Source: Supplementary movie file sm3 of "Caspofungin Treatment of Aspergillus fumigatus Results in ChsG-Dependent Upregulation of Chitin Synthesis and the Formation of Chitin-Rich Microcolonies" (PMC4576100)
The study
The authors treat the mould A. fumigatus with caspofungin, an echinocandin drug that inhibits synthesis of the cell wall polymer β-1,3-glucan. They test wild type and chitin synthase mutants for growth, drug sensitivity and cell wall chitin.

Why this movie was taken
It appears to belong to the live imaging of hyphae in a microfluidic perfusion chamber, where medium can be exchanged during filming. The file has no specific caption. Treatment with caspofungin is inferred from the text; the microfluidic experiments described used 32 µg/ml in Sabouraud dextrose medium at some stage. The strain (probably wild type), the exact dose, any pretreatment with CaCl2 and calcofluor white, any later change of medium, and the time of drug addition are not stated for this file. Single panel, grey transmitted-light image, no fluorescence channel shown. 74 frames; frame interval and total duration not given. Scale bar 100 µm.

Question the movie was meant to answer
How do the growth and shape of A. fumigatus hyphae change over time during exposure to caspofungin?

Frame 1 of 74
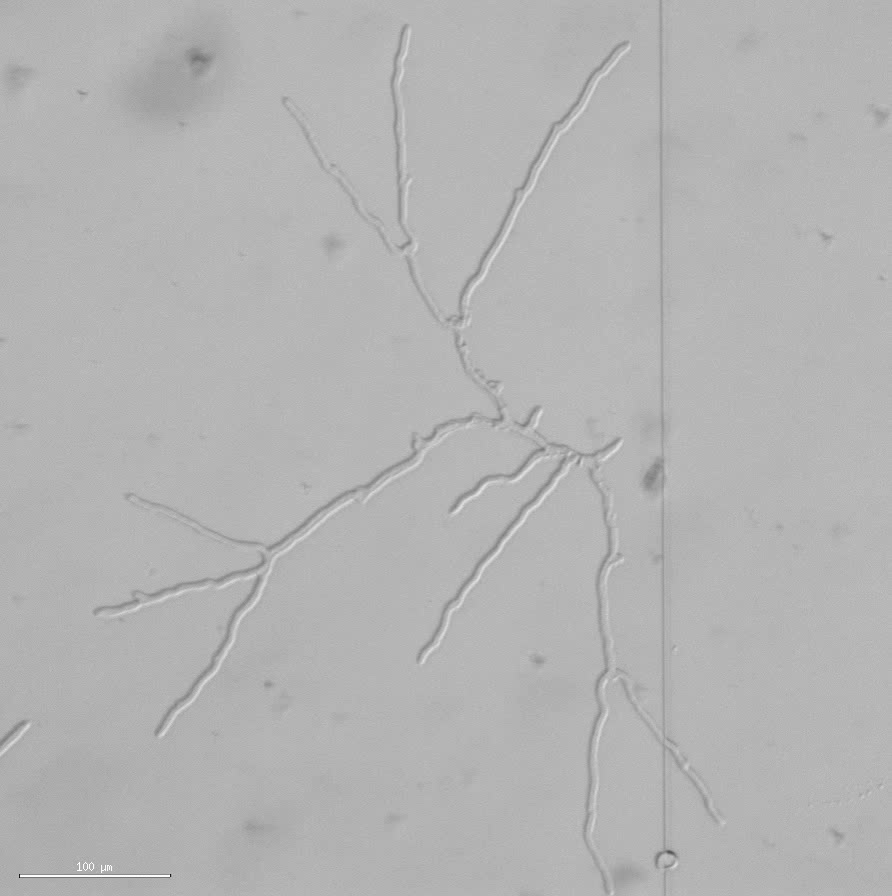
The system is a young *Aspergillus fumigatus* mycelium: branched hyphal tubes a few micrometres wide, divided by septa whose pores normally let cytoplasm pass between compartments. Each hypha lengthens at its tip, where vesicles deliver membrane and wall-building enzymes. β-1,3-glucan synthase spins out the main load-bearing polymer, chitin is made alongside it, and cross-linking stiffens the new wall against turgor. Caspofungin blocks the glucan step, so the experiment asks whether growing tips stall, swell or burst, and whether surviving compartments can resume growth, perhaps with chitin compensating.

No tip has ballooned or released its contents: the apices are slender and cleanly rounded, so the wall still holds turgor everywhere in view. Several branches, some about 200 µm long, have strong refractile contrast, suggesting cytoplasm-filled, turgid compartments. The stem leading to the upper branches, the upper outermost branch and thin side branches at the left and lower right are paler. They may be thinner, older and more vacuolated, or slightly out of focus; nothing beside them looks like spilled cytoplasm, so emptying is not shown. Wavy outlines and short lateral stubs are compatible with wall stress but also with ordinary young branching. One frame cannot show which tips are growing. If apices do fail, the septa should matter, because *A. fumigatus* plugs injured septal pores with Woronin bodies (PMC5345055).

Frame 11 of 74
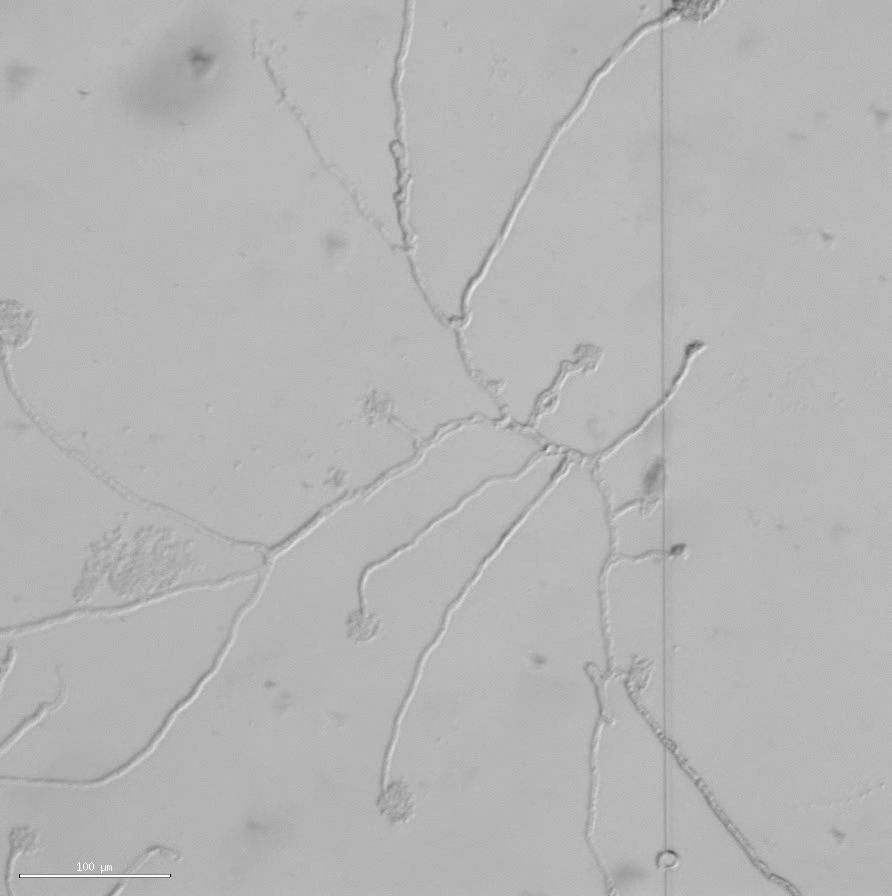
The colony grew vigorously and then lysed at its apices in a near-synchronous wave. Through about frame 4 the tips kept extending, the pale branches included: leading tips advanced roughly 40–50 µm per frame, the long central hypha added about 90 µm, and short stubs became branches. From frames 3 to 6, one tip after another released a granular cloud, and those hyphae stopped lengthening. The largest cloud, about 70 µm across, came from a short lateral stub on a left branch, so young side apices failed as well as leading ones. This fits caspofungin weakening the apex, where new wall is thinnest and still needs β-1,3-glucan, so turgor ruptures it and expels cytoplasm. In a labelled companion experiment from the same study, tips extended intact in drug-free medium and burst in the same way after 32 µg/ml caspofungin. The fast growth before lysis suggests that the drug became effective only here.

Damage is partly compartmental. Several spent hyphae look pale or beaded, while some segments keep strong contrast, as expected if plugged septa confine lysis to tip compartments (PMC11069582). By frames 8–11, short new outgrowths hug the upper middle hypha and emerge at the lower fork, suggesting surviving compartments are restarting growth.

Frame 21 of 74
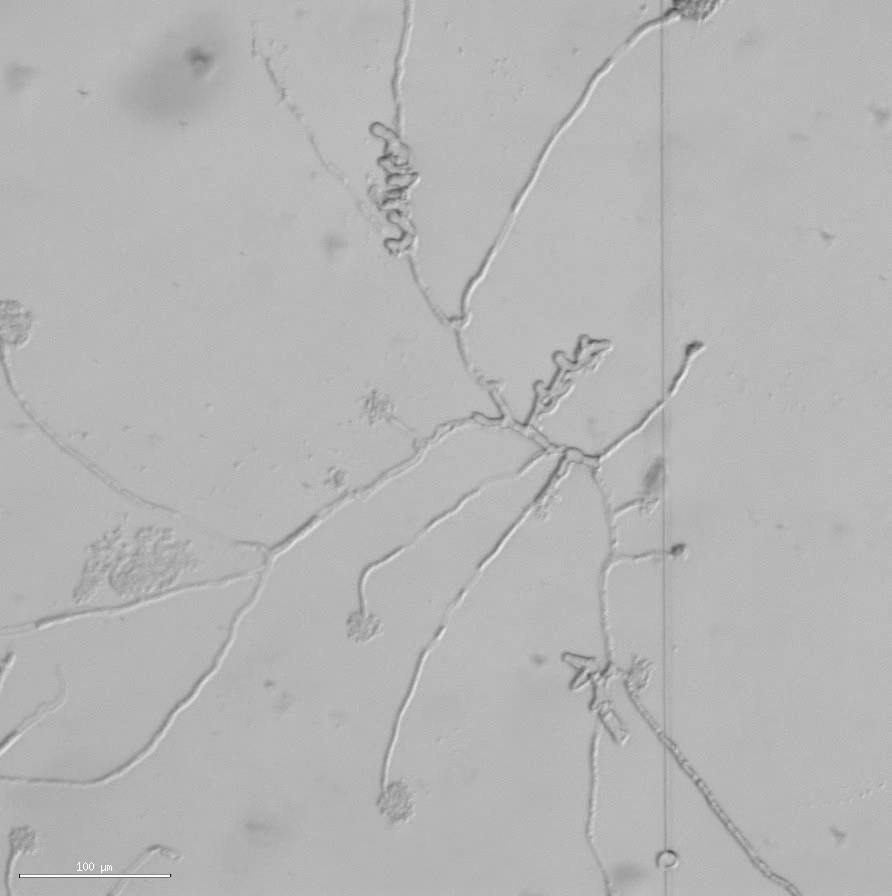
Surviving compartments are restarting growth, but as crowded, stunted branches instead of long hyphae. Along the upper middle hypha, the few outgrowths become a contorted cluster of lobes mostly 10–20 µm long, and more stubs radiate from the lower fork. These cells can still establish tips but apparently cannot sustain one dominant apex, as expected if glucan synthesis remains blocked.

Living cytoplasm seems to move back into spent tubes. Sharp contrast returns to the short side branch and adjoining central stem from about frame 10 and reaches the hub's far side by frames 16–18. The side branch then pushes new lobes through its burst end by frame 21. At the base of the burst central hypha, a sharp inner stretch lengthens from roughly 10 to 30 µm between frames 9 and 16. *A. fumigatus* under caspofungin is known both to grow new hyphae inside lysed ones and to refill lysed compartments (PMC12884456); the advancing stretch favours intrahyphal growth there, while the side branch could be either.

Recovery is fragile: that inner stretch ends in a granular patch by frames 17–20, and another forms beside the upper cluster, so some new tips lyse too. The old long hyphae do not resume extension, and several become patchier, consistent with emptying or vacuolation.

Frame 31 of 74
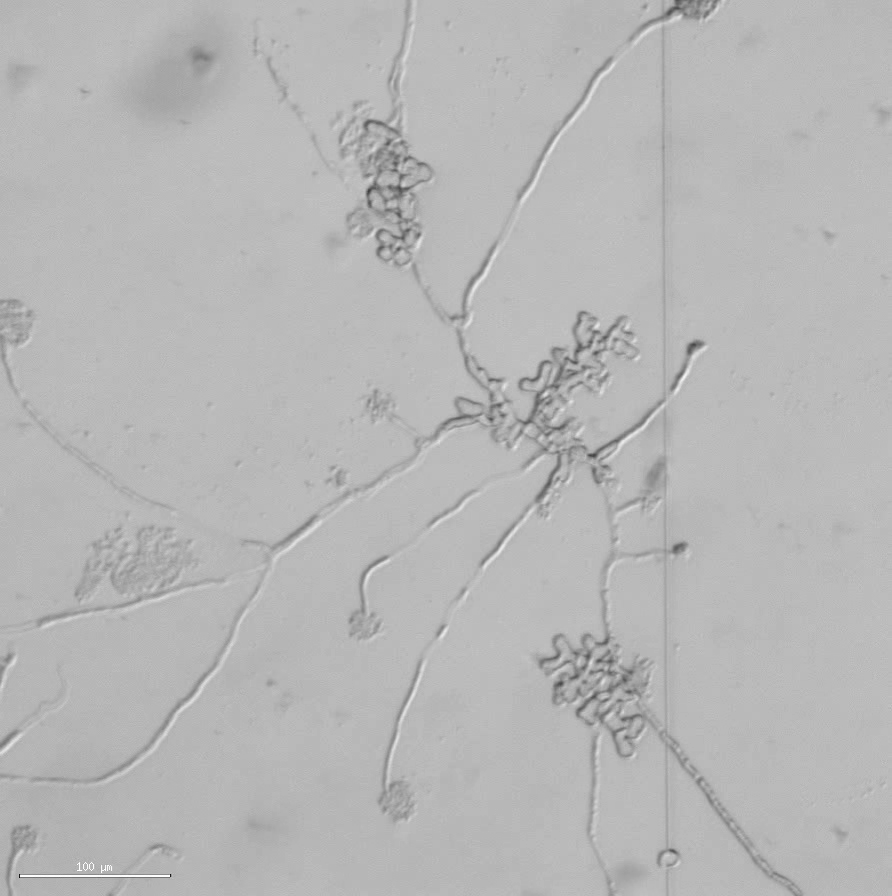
Surviving compartments keep making new apices, but the growth goes into branching and swelling instead of extension. The lower fork thickens into a rosette roughly 75 µm across, and the revived side branch becomes a bush of short, forked lobes. Its front advances only about 15–25 µm in ten frames, whereas the central hypha gained about 90 µm within the first few. By frame 24 the central stem also carries its own lobes, and by frame 28 they surround the hub, strengthening the case that living cytoplasm had reoccupied it. Tips probably start normally but lose polarity or stall when their wall lacks glucan. A companion fluorescence movie of this field, probably calcofluor white, shows the new lobes staining about two to three times brighter than the old hyphae, consistent with chitin-rich wall, though overlapping lobes also add signal.

The upper cluster shows the cost. Its lobes become rounder, then a granular cloud appears beside its distal end by frame 26 and another at its flank by frame 28; neither stains as wall, consistent with turgor rupturing weak new wall and expelling cytoplasm. Neighbouring lobes stay sharply outlined, so lysis is still local, and this cluster grows more slowly than the other two. The old long hyphae remain arrested.

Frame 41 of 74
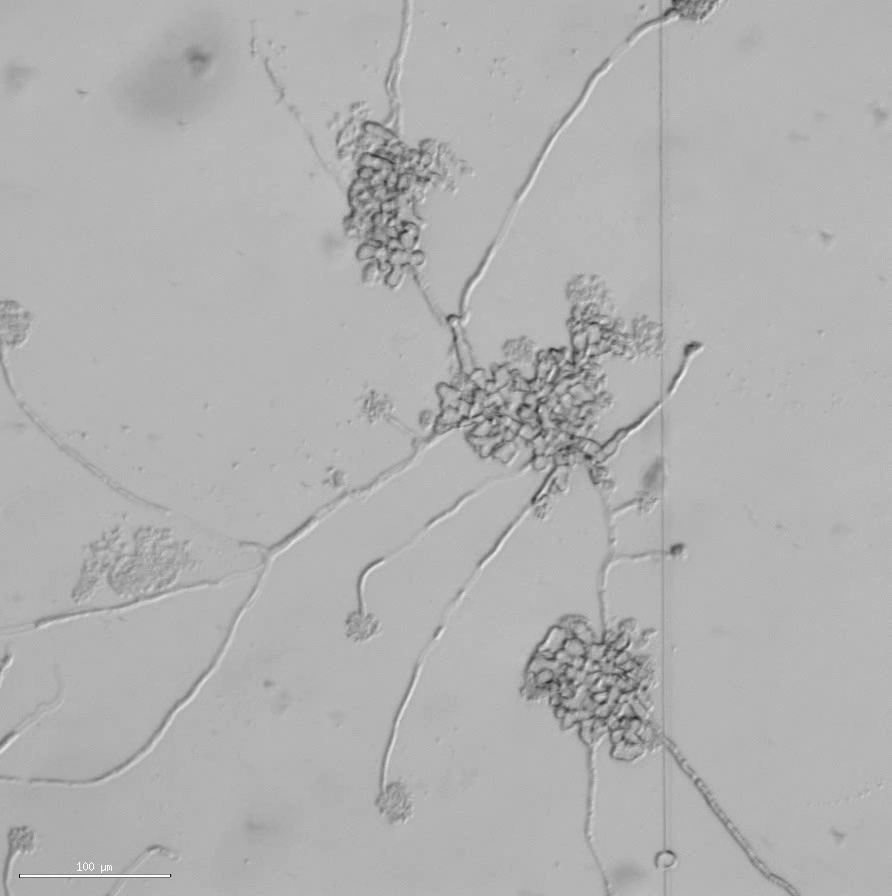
Surviving compartments now spend their growth filling in around themselves, while their most advanced tips are lost. Lobes from the central stem and side branch merge into one crowded mass about 115 µm across. The lower rosette closes its gaps and reaches roughly 90 µm. Many lobes look rounded and broad, suggesting new wall is still being made but spread over the lobe surface instead of focused at an apex.

The side branch's outer lobes turn granular from about frame 33, with a distinct cloud beyond its end by frame 38. In the companion wall-stain movie these granular zones stay outside the brightly stained lobes, which supports expelled contents rather than thin new growth. That front barely advances while lobes behind it multiply, as expected if the newest, weakest walls burst and sealed neighbours branch again. The upper cluster repeats this, losing its outer flank around frame 36 yet adding lobes along its other side and lower end, so local lysis does not stop its growth.

No lobe escapes as a normal long hypha, and the old ones stay arrested. The net result is survival with growing biomass but little spread, probably limited by persistent glucan shortage.

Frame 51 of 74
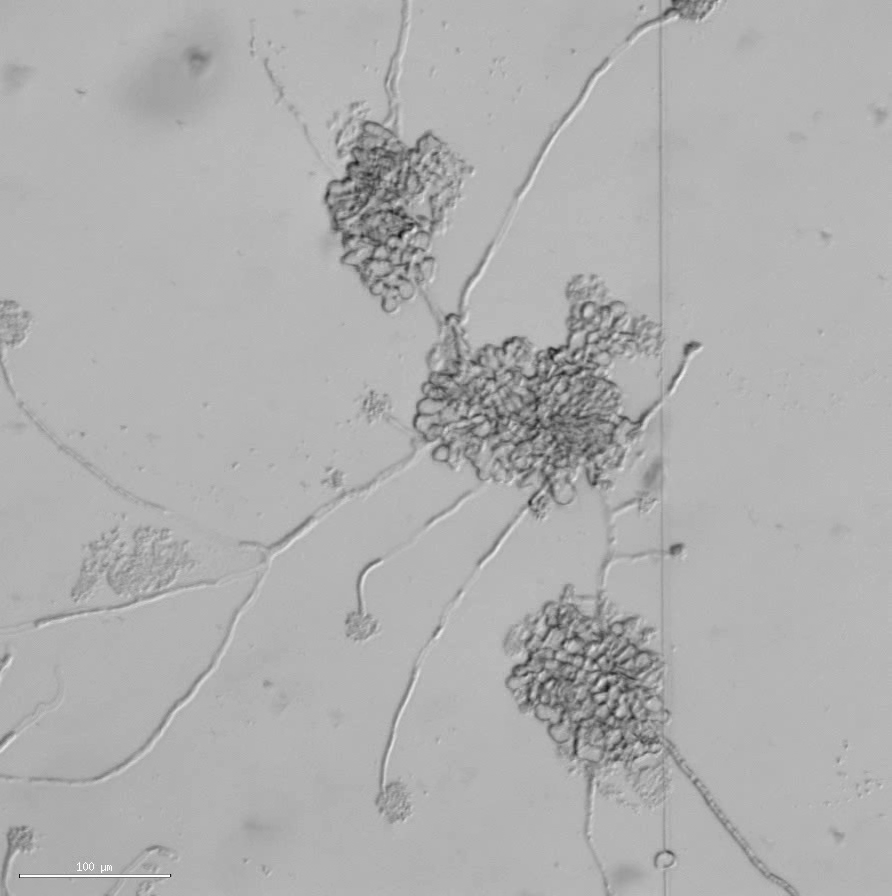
Surviving compartments keep building biomass inside compact colonies, and many of their newest lobes expand almost evenly in all directions. The central mass widens from about 115 to 140 µm, while its interior packs into tightly crowded, partly radiating lobes. Round lobes line its stem-side edge, and a nearly spherical one about 15 µm across swells at its lower margin by frame 48. Turgor is probably stretching wall that lacks enough glucan to hold a tube shape; whether extra chitin prevents rupture cannot be seen here.

Lysis and regrowth still alternate. By frame 51 the side branch's damaged outer region carries fresh rounded lobes, so the tip losses I described earlier did not permanently stop growth there. The upper cluster extends at its lower end and both flanks, partly into its earlier granular zone. The lower rosette reaches about 105 µm, but a new granular cloud spills from its lower edge, consistent with peripheral lobes bursting.

The old hyphae remain arrested, and no new long hypha escapes.

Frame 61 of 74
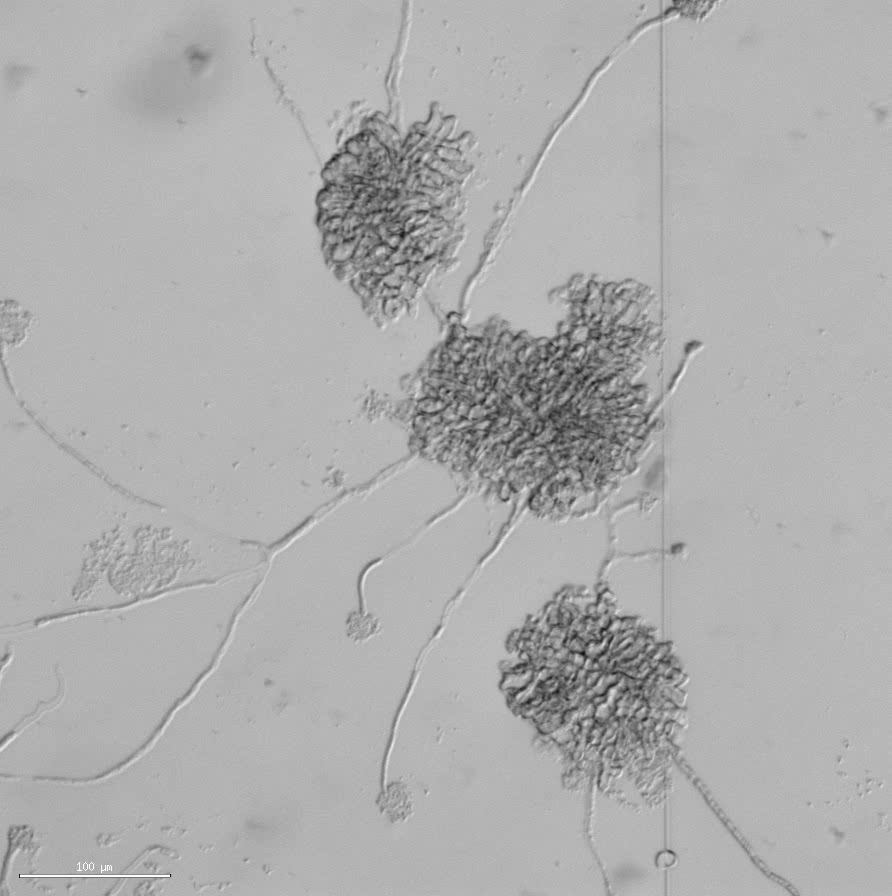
Some surviving compartments are regaining polarity: new growth there shifts from near-spherical swelling toward narrower, elongated lobes. The change is clearest in the upper cluster, where finger-like branches push from about frame 56 into the granular right flank, directed mostly outward by frame 61. The central mass also becomes a finer, denser weave, and the rounded lobes along its stem side become hard to pick out after frame 56. The shift is uneven, because the upper cluster's left and lower sides and much of the rosette still carry broad, rounded lobes at frame 61. The central mass widens from about 140 to 160 µm, and the lower rosette from about 105 to 125 µm.

Tips are probably holding growth at an apex longer, as recovering glucan synthesis or a better-reinforced chitin wall would allow. Growth under high caspofungin with raised chitin synthase expression is known in *A. fumigatus* (PMC5472186), but an unmarked medium change could do the same.

In the companion wall-stain movie the upper cluster's granular flank is at first much dimmer than the lobes, then bright lobes advance into it, so new hyphae appear to be growing through spilled contents. Pale material along the base of the upper right hypha lacks such staining, which favours leakage over sprouting. No long hypha has escaped.

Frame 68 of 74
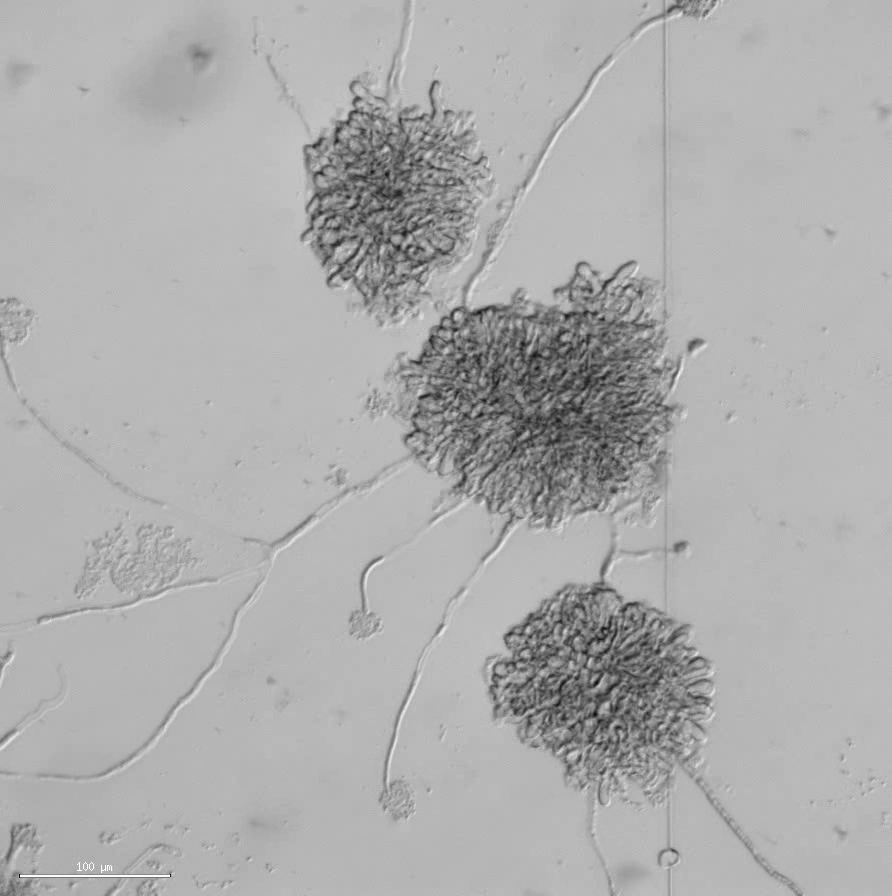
Surviving compartments are now feeding growth into many narrow branches that run outward side by side, so the regained polarity seems to be holding. The central mass turns from a tangled weave into a largely radial array, and its branches fill the notch between the stem and the side branch. The upper cluster lags, with large rounded lobes still on its left and lower sides at frame 65.

Spread also quickens: in seven frames the central mass widens from about 165 to 190 µm, the lower rosette from 125 to 150 µm and the upper cluster from 105 to 125 µm. Each front still advances only about 2 µm per frame, far below the original hyphae, and no long hypha escapes beyond short, blunt fingers. Glucan synthesis is probably recovering partly, or alternative wall is compensating; more tips in a larger colony could also contribute.

Lysis probably continues locally, because a pale granular fringe forms outside the rosette's left edge by frame 65. The upper cluster's lower lobes also turn pale by frame 68, but they still stain as wall in the companion movie, so focus is the likelier cause there. The old hyphae stay arrested. Material along the upper right hypha barely changes, which favours leaked contents over sprouting.

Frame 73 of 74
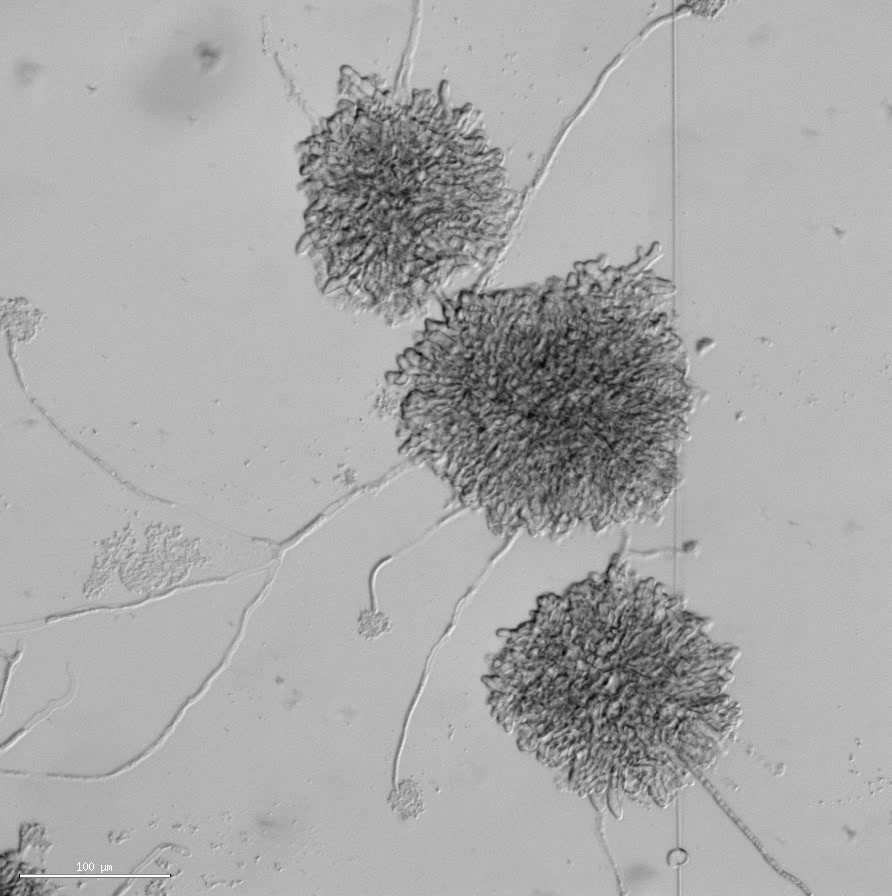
Surviving compartments keep the outward, polarized growth going, and the separate colonies are beginning to meet. Between frames 68 and 73 the lower rosette widens from about 150 to 170 µm, the upper cluster from about 125 to 145 µm and the central mass by roughly 15 µm, so each front now gains about 2 µm per frame, slightly faster than over the previous interval.

The edges now carry short, tapering fingers, the longest extending about 10–15 µm. Apices probably hold a growth axis better than in the swelling phase, but still cannot sustain a fast leading hypha. The new walls also still fail in places: at frame 72 a pale, irregular plume appears about 12 µm beyond the central mass's right edge and stays there, without visible staining in the companion wall-stain movie, as expected of cytoplasm expelled from a burst tip.

The upper cluster reaches the neighbouring arrested hypha and almost closes its gap with the central mass, while the lower rosette sprouts lobes up the stem. No fusion is resolvable. The old tips remain arrested: recovery comes from branching behind them, consistent with partial wall restoration or compensation.

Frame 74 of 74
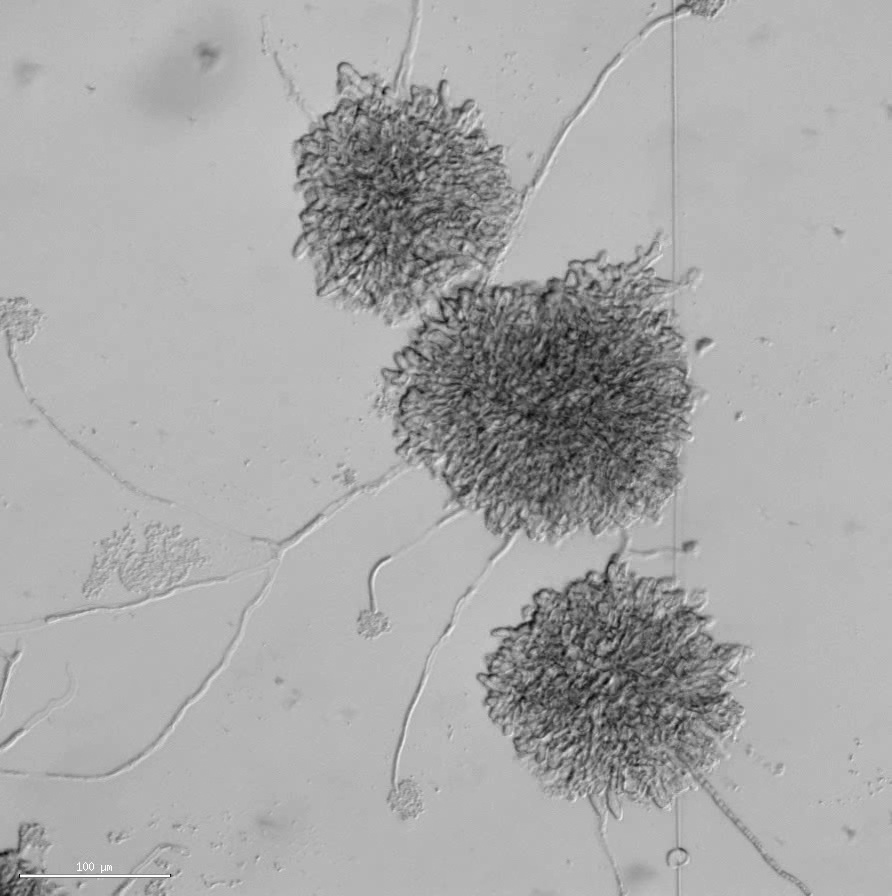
Surviving compartments are still growing outward, but at least one of their newest apices probably cannot hold its turgor. At the central mass's upper outer corner, a finger that ended cleanly in frame 73 now carries a pale, irregular, rounded patch about 15–18 µm beyond its former end. Neighbouring fronts advance only a micrometre or two per frame, and the patch has almost no signal in the companion wall-stain movie, so expelled cytoplasm from a burst tip is more likely than growth. The adjacent long finger also looks thinner and fainter, perhaps partly drained, but focus could contribute.

Elsewhere the tips keep extending: the lower rosette's outer fingers lengthen by about 2–4 µm, and the upper cluster and central mass now almost touch. The old hyphae stay arrested.

The movie therefore ends with recovery incomplete. Polarity has partly returned and biomass keeps rising through branching, yet apical walls probably remain fragile, and the long-hypha form seen before lysis has not been restored.

